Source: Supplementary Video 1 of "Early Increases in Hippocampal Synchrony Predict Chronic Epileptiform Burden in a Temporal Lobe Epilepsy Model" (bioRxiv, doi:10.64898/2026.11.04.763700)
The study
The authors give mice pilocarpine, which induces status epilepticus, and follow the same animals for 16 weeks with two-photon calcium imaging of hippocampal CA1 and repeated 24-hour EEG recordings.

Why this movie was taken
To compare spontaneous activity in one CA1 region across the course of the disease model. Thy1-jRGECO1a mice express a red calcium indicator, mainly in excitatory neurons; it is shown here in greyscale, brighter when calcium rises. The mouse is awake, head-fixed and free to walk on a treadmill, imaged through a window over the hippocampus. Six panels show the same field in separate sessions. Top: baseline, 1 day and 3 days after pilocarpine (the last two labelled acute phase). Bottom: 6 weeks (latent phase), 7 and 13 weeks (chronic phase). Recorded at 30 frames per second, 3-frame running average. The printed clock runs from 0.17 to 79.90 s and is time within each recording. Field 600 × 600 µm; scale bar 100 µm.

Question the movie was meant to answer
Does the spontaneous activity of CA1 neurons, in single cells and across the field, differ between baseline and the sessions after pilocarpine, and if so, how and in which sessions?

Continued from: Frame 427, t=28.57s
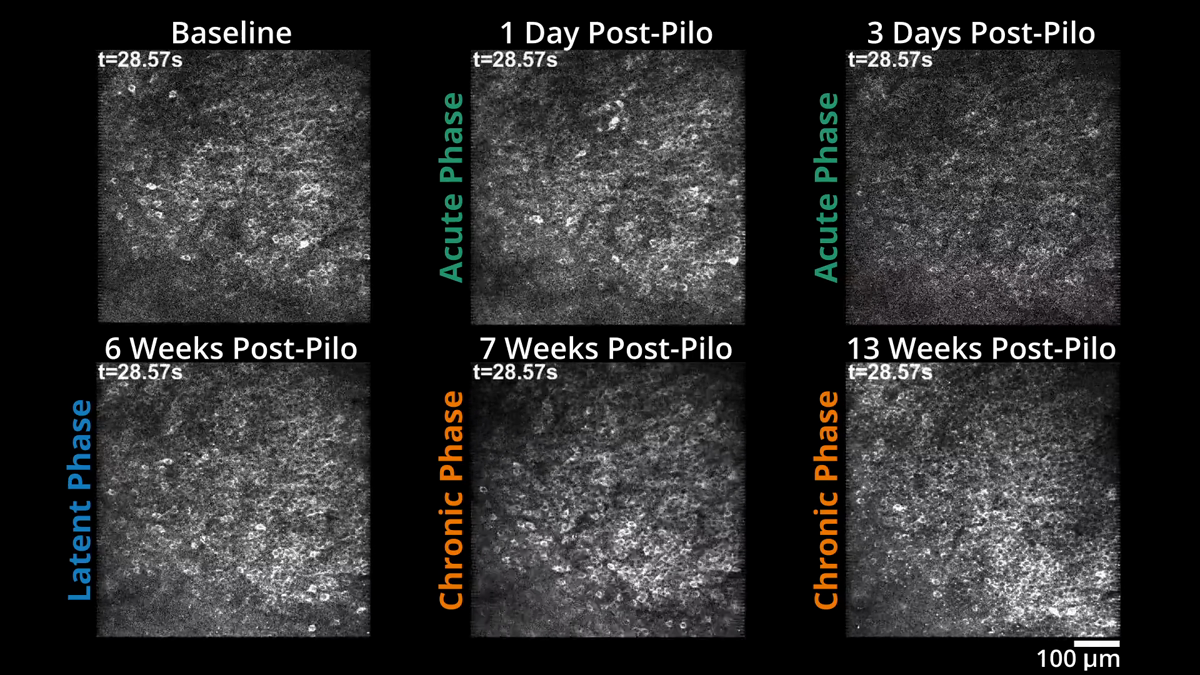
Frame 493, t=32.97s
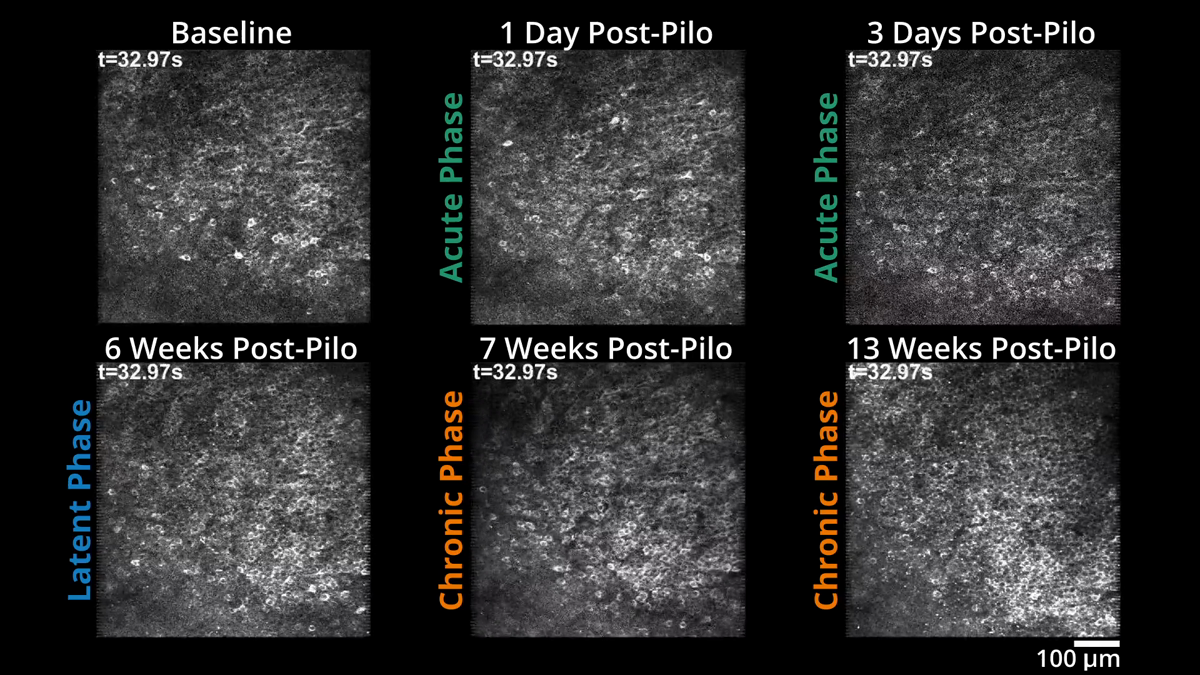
At 7 weeks, individual CA1 pyramidal cells recover their ability to fire before the population discharges again. Calcium from the 28.30 s burst drains by 29.23 s and the layer is near its dimmest at 30.83 s. From about 31.0 s a few separated somata brighten strongly, with changing membership, and some are still raised at 32.3 s, without recruiting their neighbours. The full burst then ignites, peaking at 32.57 s; its tail fills the field at 32.97 s. Similar isolated firing came about 1–1.5 s before the bursts at 8.30 and 23.77 s. It may mark returning excitability rather than a direct trigger, since those cells fire for over a second without effect, though three cases could be chance.

The day 3 network bursts again: somata and neuropil stay raised from about 28.97 to 29.37 s and are low by 30.03 s. A second burst builds in steps over about 0.4 s to a peak at 32.57 s, as if recruitment were slower this time.

Baseline neurons co-activate briefly and widely at 30.17 s, when about a third of measured somata brighten by more than a quarter, while smaller groups take turns before and after. Day 1 and 6 weeks show changing individual cells, and 13 weeks shows no clear surge.

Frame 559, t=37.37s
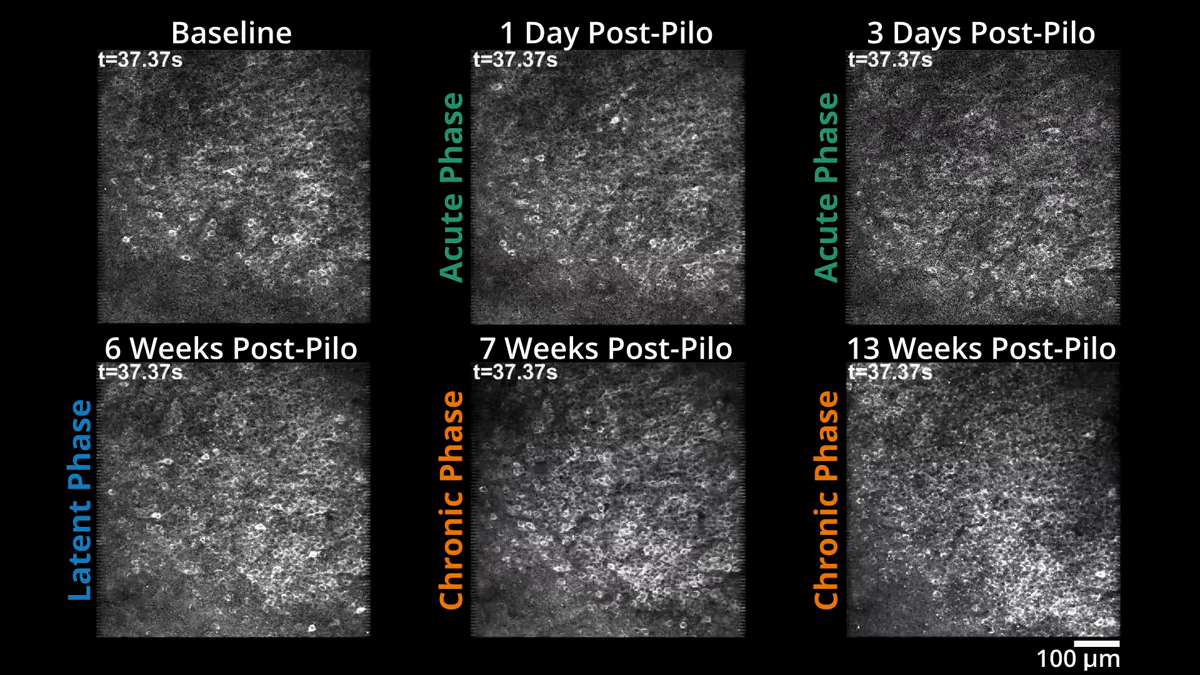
At 7 weeks, the CA1 population reignites after a silence with no obvious lead-up. Calcium drops sharply by 33.77 s and the layer stays dim through 36.70 s, with no more than one or two weakly active cells. Within about 0.3 s the whole field surges, peaking at 37.10 s at about 3.3 times rest, and somata and neuropil are still raised at 37.37 s. This weakens the idea that isolated firing is needed before a burst. An abrupt volley from outside the field, perhaps CA3, fits at least as well. Many of the same ringed somata stand out as at 32.97 s, so successive bursts probably recruit largely the same population.

Day 3 neurons discharge together at 34.97 s, about 1.5-fold, with nearly all somata joining, and fade by 35.90 s. A weaker rise begins by 37.37 s.

At day 1, scattered groups of neurons brighten at 33.77–34.43 s, then fade, but most of the layer is not recruited. At 6 weeks, scattered cells brighten by 37.37 s. Baseline cells continue taking turns, and 13 weeks shows no clear surge.

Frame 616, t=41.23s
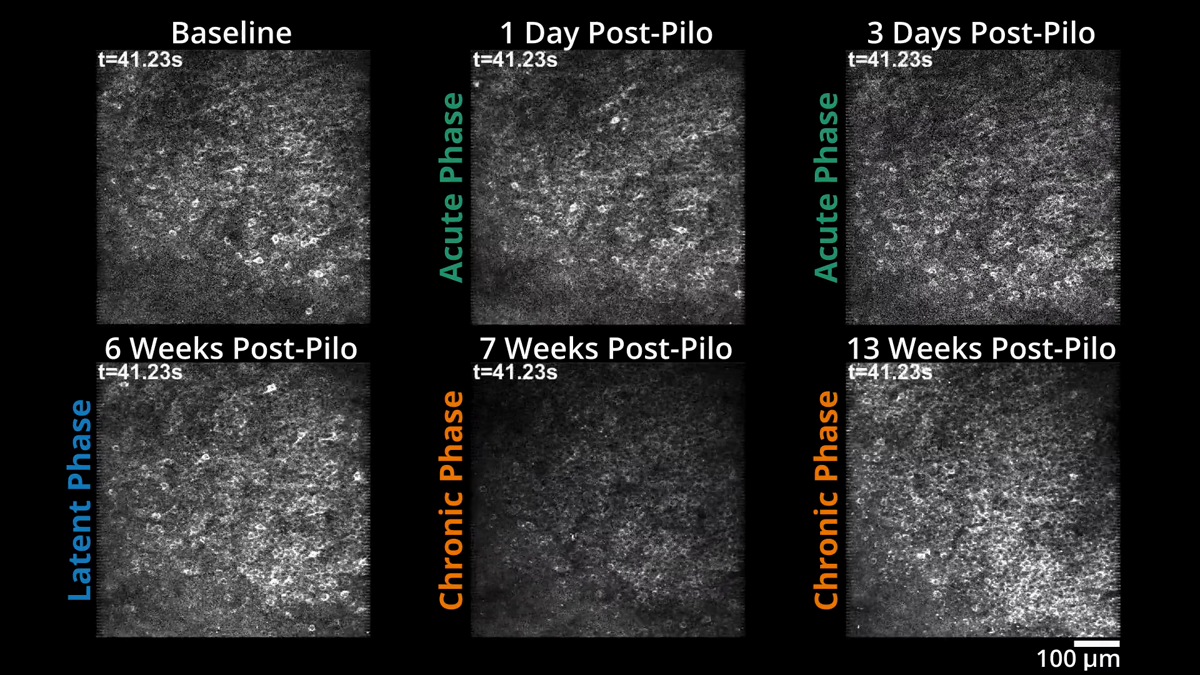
At day 3, the CA1 population discharges in a run of bursts. A weak rise peaks at 37.50 s. Stronger ones follow at 39.10 s, lasting about half a second, and at 40.03 s, with calcium partly cleared in between at about 39.6 s, and a weaker rise, mostly in somata, peaks at 41.10 s. These are separate discharges about 1 s apart rather than one held plateau, so the network re-engages before its calcium has fully cleared, with varying strength. Such clustering suggests that input volleys arrive in groups, or that each burst leaves the circuit briefly more excitable.

At 7 weeks, pyramidal cells unload most of their burst calcium by 38.03 s and stay dim through 41.23 s. One or two separate cells brighten weakly around 39.5–40.3 s without recruiting the layer, which again suggests that isolated firing alone does not ignite a burst.

At day 1, a scattered group brightens strongly at 39.90 s and mostly fades by 40.57 s, a brief co-activation that leaves most neighbours out. Baseline and 6-week cells keep trading places, and at 13 weeks only individual cells change.

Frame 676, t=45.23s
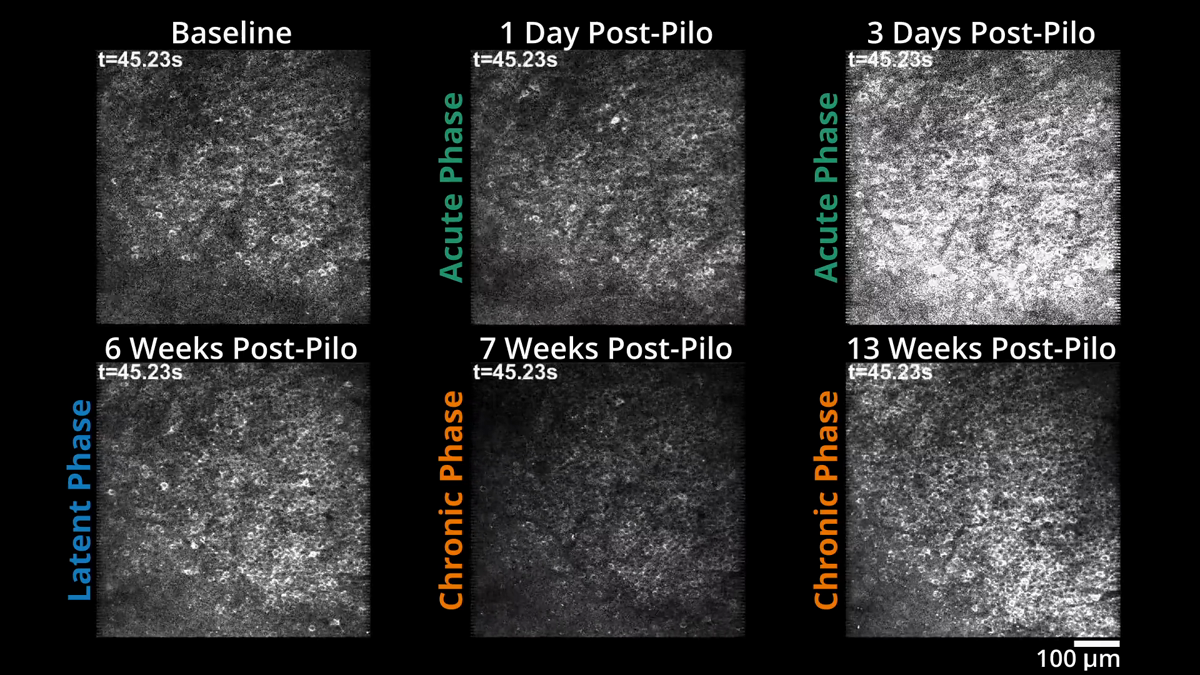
At day 1, the CA1 population shows its first clear field-wide discharge. Somata and neuropil brighten together at 41.77 s, about 1.4-fold across the field and with nearly all measured somata taking part, and have largely fallen by 42.2 s, leaving scattered bright cells. Synchrony can therefore appear within a day of pilocarpine, probably because acute loss of inhibition lets a strong volley recruit most cells, although a single event cannot show how often this happens.

The day 3 network bursts weakly at 43.23 and 44.03 s and more strongly at 44.83 s. Before that calcium has cleared, it surges at 45.23 s so strongly, about 2.5-fold, that neuropil blurs most somatic rings. Two volleys 0.4 s apart may summate.

At 7 weeks, a full burst peaks at 41.50 s, over 3-fold, and clears by 42.57 s. A smaller one follows at 42.97 s, so re-engagement can take about 1.5 s, probably with less strength because recovery is incomplete; the cells then stay dim.

At 13 weeks, somata and neuropil show their widest co-activation yet, beginning at 44.57 s: over a quarter of measured somata brighten by more than a quarter, but the field as a whole rises only about 15%, and many neighbours stay out. Baseline neurons briefly co-activate as a scattered group at 44.3–44.7 s, without recruiting the layer, and 6 weeks shows no clear surge.

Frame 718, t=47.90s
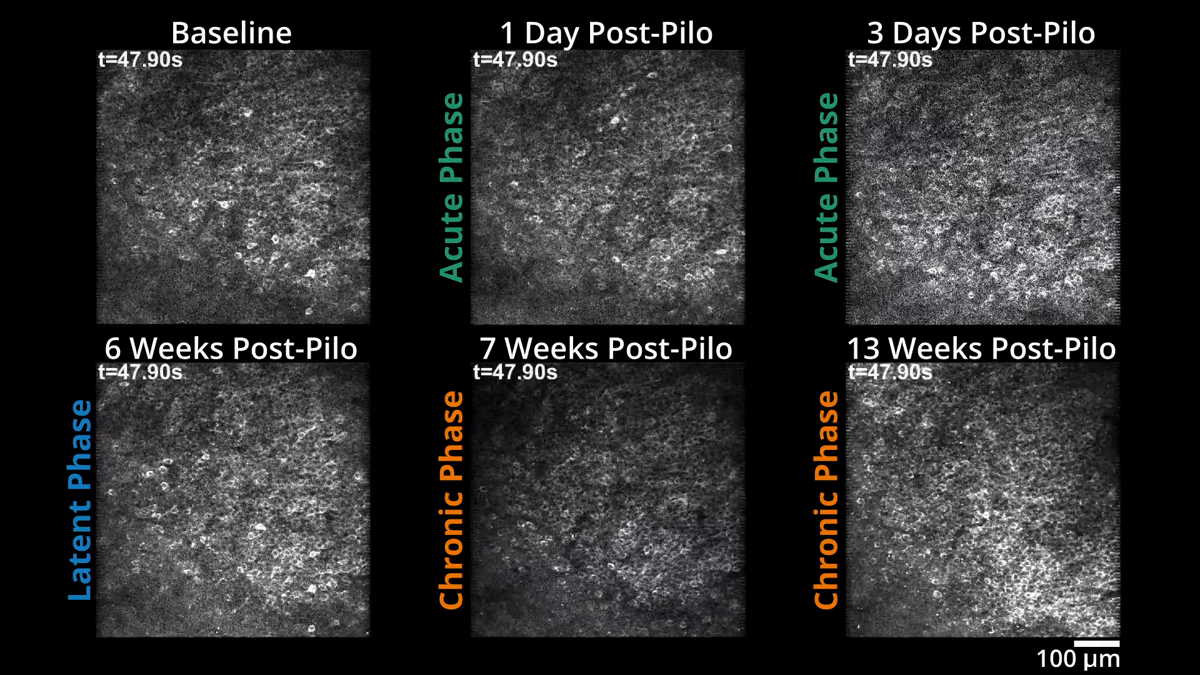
At 7 weeks, the CA1 population ignites again from near silence. Pyramidal cells are near rest at 45.63 s, and by 46.03 s calcium has surged through neuropil and somata across the field, with no isolated firing beforehand. The neuropil has dropped by 46.57 s, leaving ringed somata standing out. This again supports faster clearance from thin processes and an abrupt synaptic volley as the trigger. A smaller population burst follows at 47.63 s, about 1.75 times rest and involving all measured somata. As at 42.97 s, it comes about 1.5 s after a full burst, which fits an after-discharge of a partly recovered network.

Day 3 neurons and neuropil lose most of the 45.23 s surge within 0.4 s, stay quiet through 47.50 s apart from a few cells, then burst together more weakly at 47.90 s.

Baseline neurons co-activate differently: a scattered group brightens from 46.03 s, is strongest around 46.57 s with changing membership, then thins out, while most neighbours stay dark. Inhibition probably keeps such ensembles sparse. Similar scattered groups brighten around 47.10 s at day 1 and 47.10–47.50 s at 6 weeks. At 13 weeks, the co-activation begun at 44.57 s has a second phase at about 45.4–45.5 s with other cells bright, and is over by 46.0 s.

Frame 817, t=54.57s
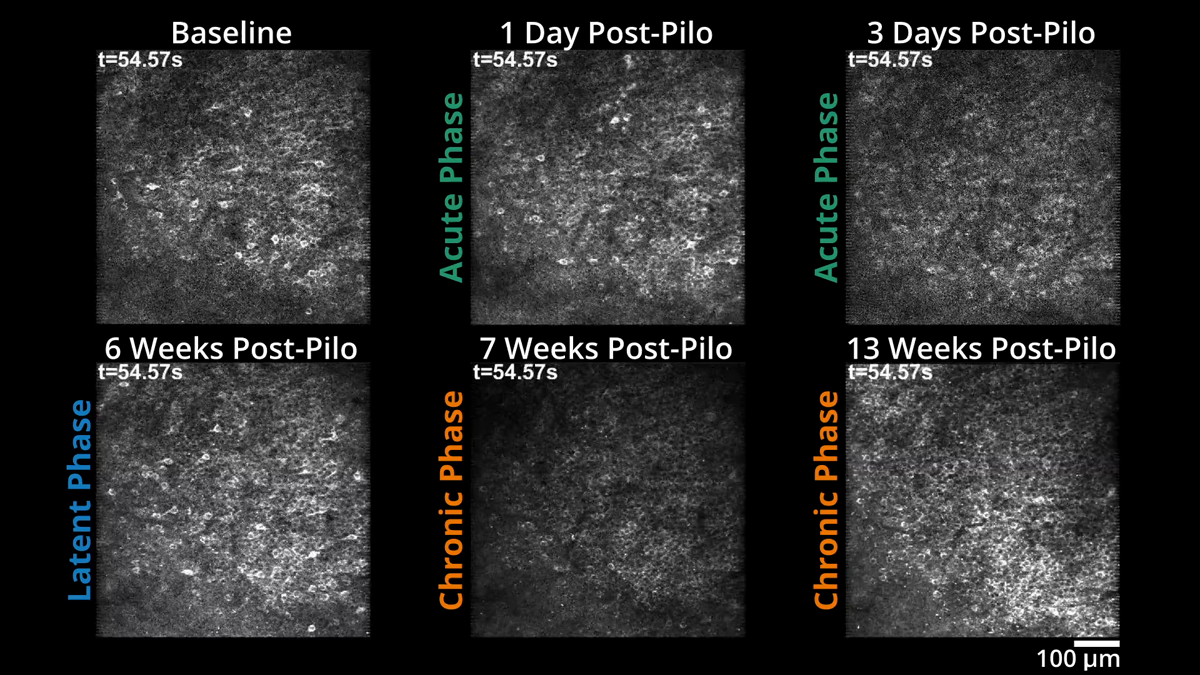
At 7 weeks, the CA1 population enters its longest pause so far. Pyramidal cells still hold some calcium at 47.90 s, the tail of the small burst at 47.63 s, then fall by 49.10 s and stay near their dimmest through 54.57 s. A few separate cells brighten around 50.6–52.4 s without recruiting the layer, so excitability persists but probably lacks a strong enough volley to ignite a burst. The silence is real, with no brief population event anywhere in it.

Day 3 neurons also drop by 49.10 s and stay low until a moderate burst at 51.63 s. A stronger one then builds over about half a second from 53.4 s to a peak of nearly 2-fold at 53.90 s, and fades by 54.57 s. The slower build suggests that cells were recruited in steps rather than by one volley.

Where the layer is not bursting, changing subsets carry the activity: scattered neurons brighten at baseline around 50.17 and 54.57 s, at day 1 by 53.50–54.57 s, and at 6 weeks most widely at 54.57 s, yet most neighbours stay out. At 13 weeks only individual cells change.

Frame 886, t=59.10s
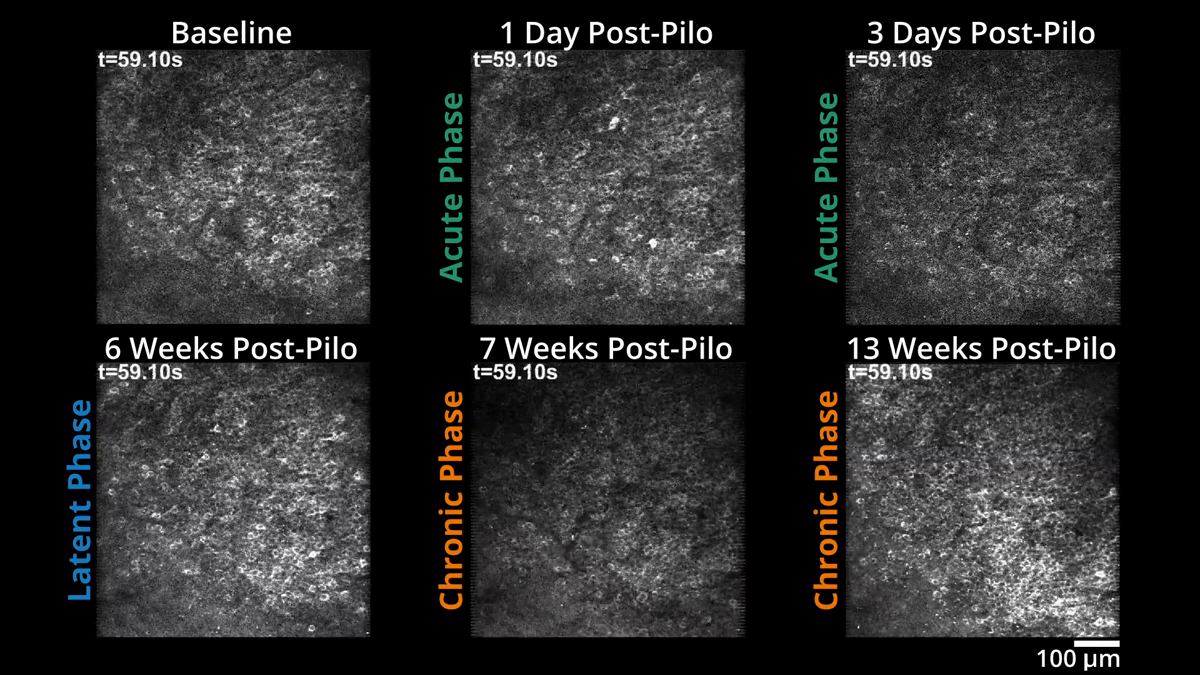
At 7 weeks, the CA1 population breaks its long pause with another full field-wide discharge. Pyramidal cells are near rest at 54.57 s, surge from 54.7 s and peak at 54.97 s at over 3 times rest. The hundreds of ringed somata with moderate neuropil at 55.37 s are its falling phase. Most calcium has cleared by 56.17 s, leaving a few separate cells bright. A silence of about 7 s neither prevented recruitment of the layer nor made the burst larger, so burst size is probably saturated once recovery is complete. The cells then stay dim through 58.43 s, when only a few brighten. By 59.10 s a faint, diffuse rise appears.

Day 3 neurons discharge twice, moderately at about 55.7 s and more strongly at 56.57 s, when nearly all somata brighten together, then fall quiet by 57 s.

At day 1, a scattered group brightens at 56.17 s and mostly fades by 56.83 s. One neuron then stays bright through 59.10 s, probably from repeated firing. Baseline cells co-activate in changing subsets through 57.63 s, then become quieter, while 6 and 13 weeks show only individual changes.

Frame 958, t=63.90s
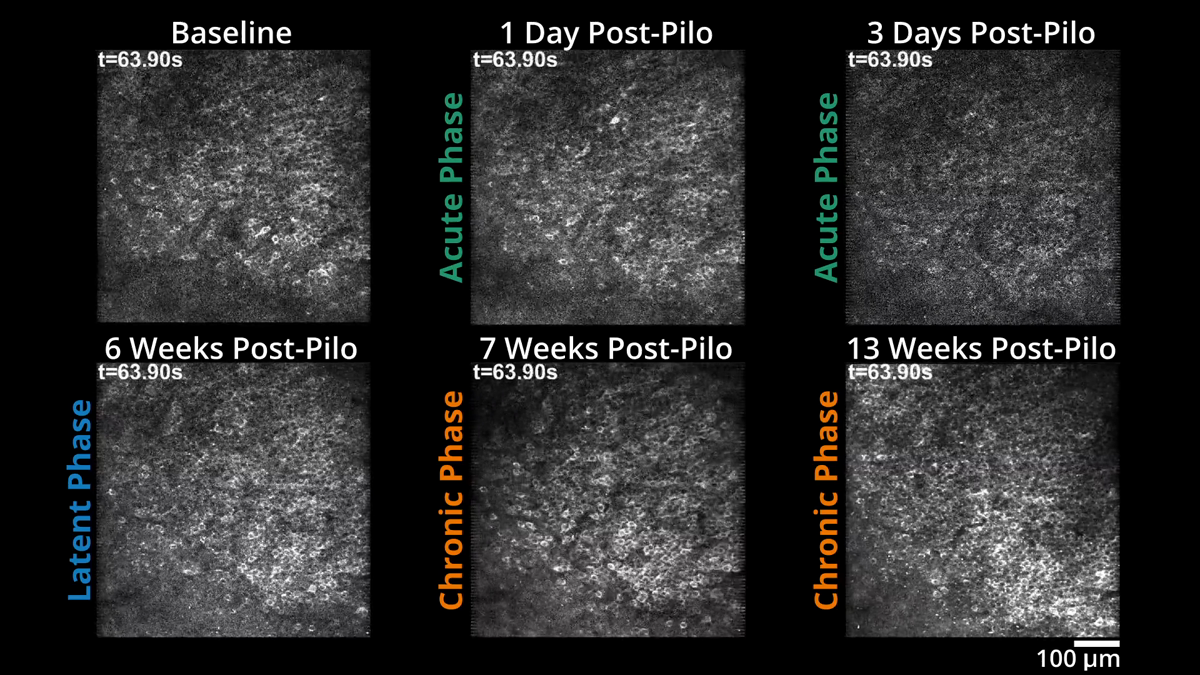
At 7 weeks, the CA1 population fires two more full bursts, 4.1 s apart. The faint rise at 59.10 s was the start of a surge that peaks at 59.37 s at about 3 times rest in somata and neuropil; the raised somata at 59.90 s are its tail. A slight, diffuse re-brightening follows around 60.8 s, and cells are near rest by 61.50 s. The next burst peaks at 63.50 s, and its tail still fills the field at 63.90 s. After a pause and then two bursts at close to the earlier spacing, the network is back in its usual cycle.

At day 3, the population discharges strongly once more after a partial activation. A weak rise at 59.50 s brightens about half the somata and leaves a scattered set raised at 59.90 s. Calcium then surges through neuropil and somata across the field at 61.63 s, about 2-fold. Most has cleared by 62.30 s, leaving some ringed somata raised, and the layer is near rest by 63.10 s. Partial firing before a full burst could reflect a weak volley followed by a stronger one.

At 6 weeks, many scattered cells co-activate around 60.17 s, about a third of the measured somata, then activity thins. Small baseline groups keep changing, including neighbouring cells bright at 63.90 s; day 1 and 13 weeks show only individual changes.

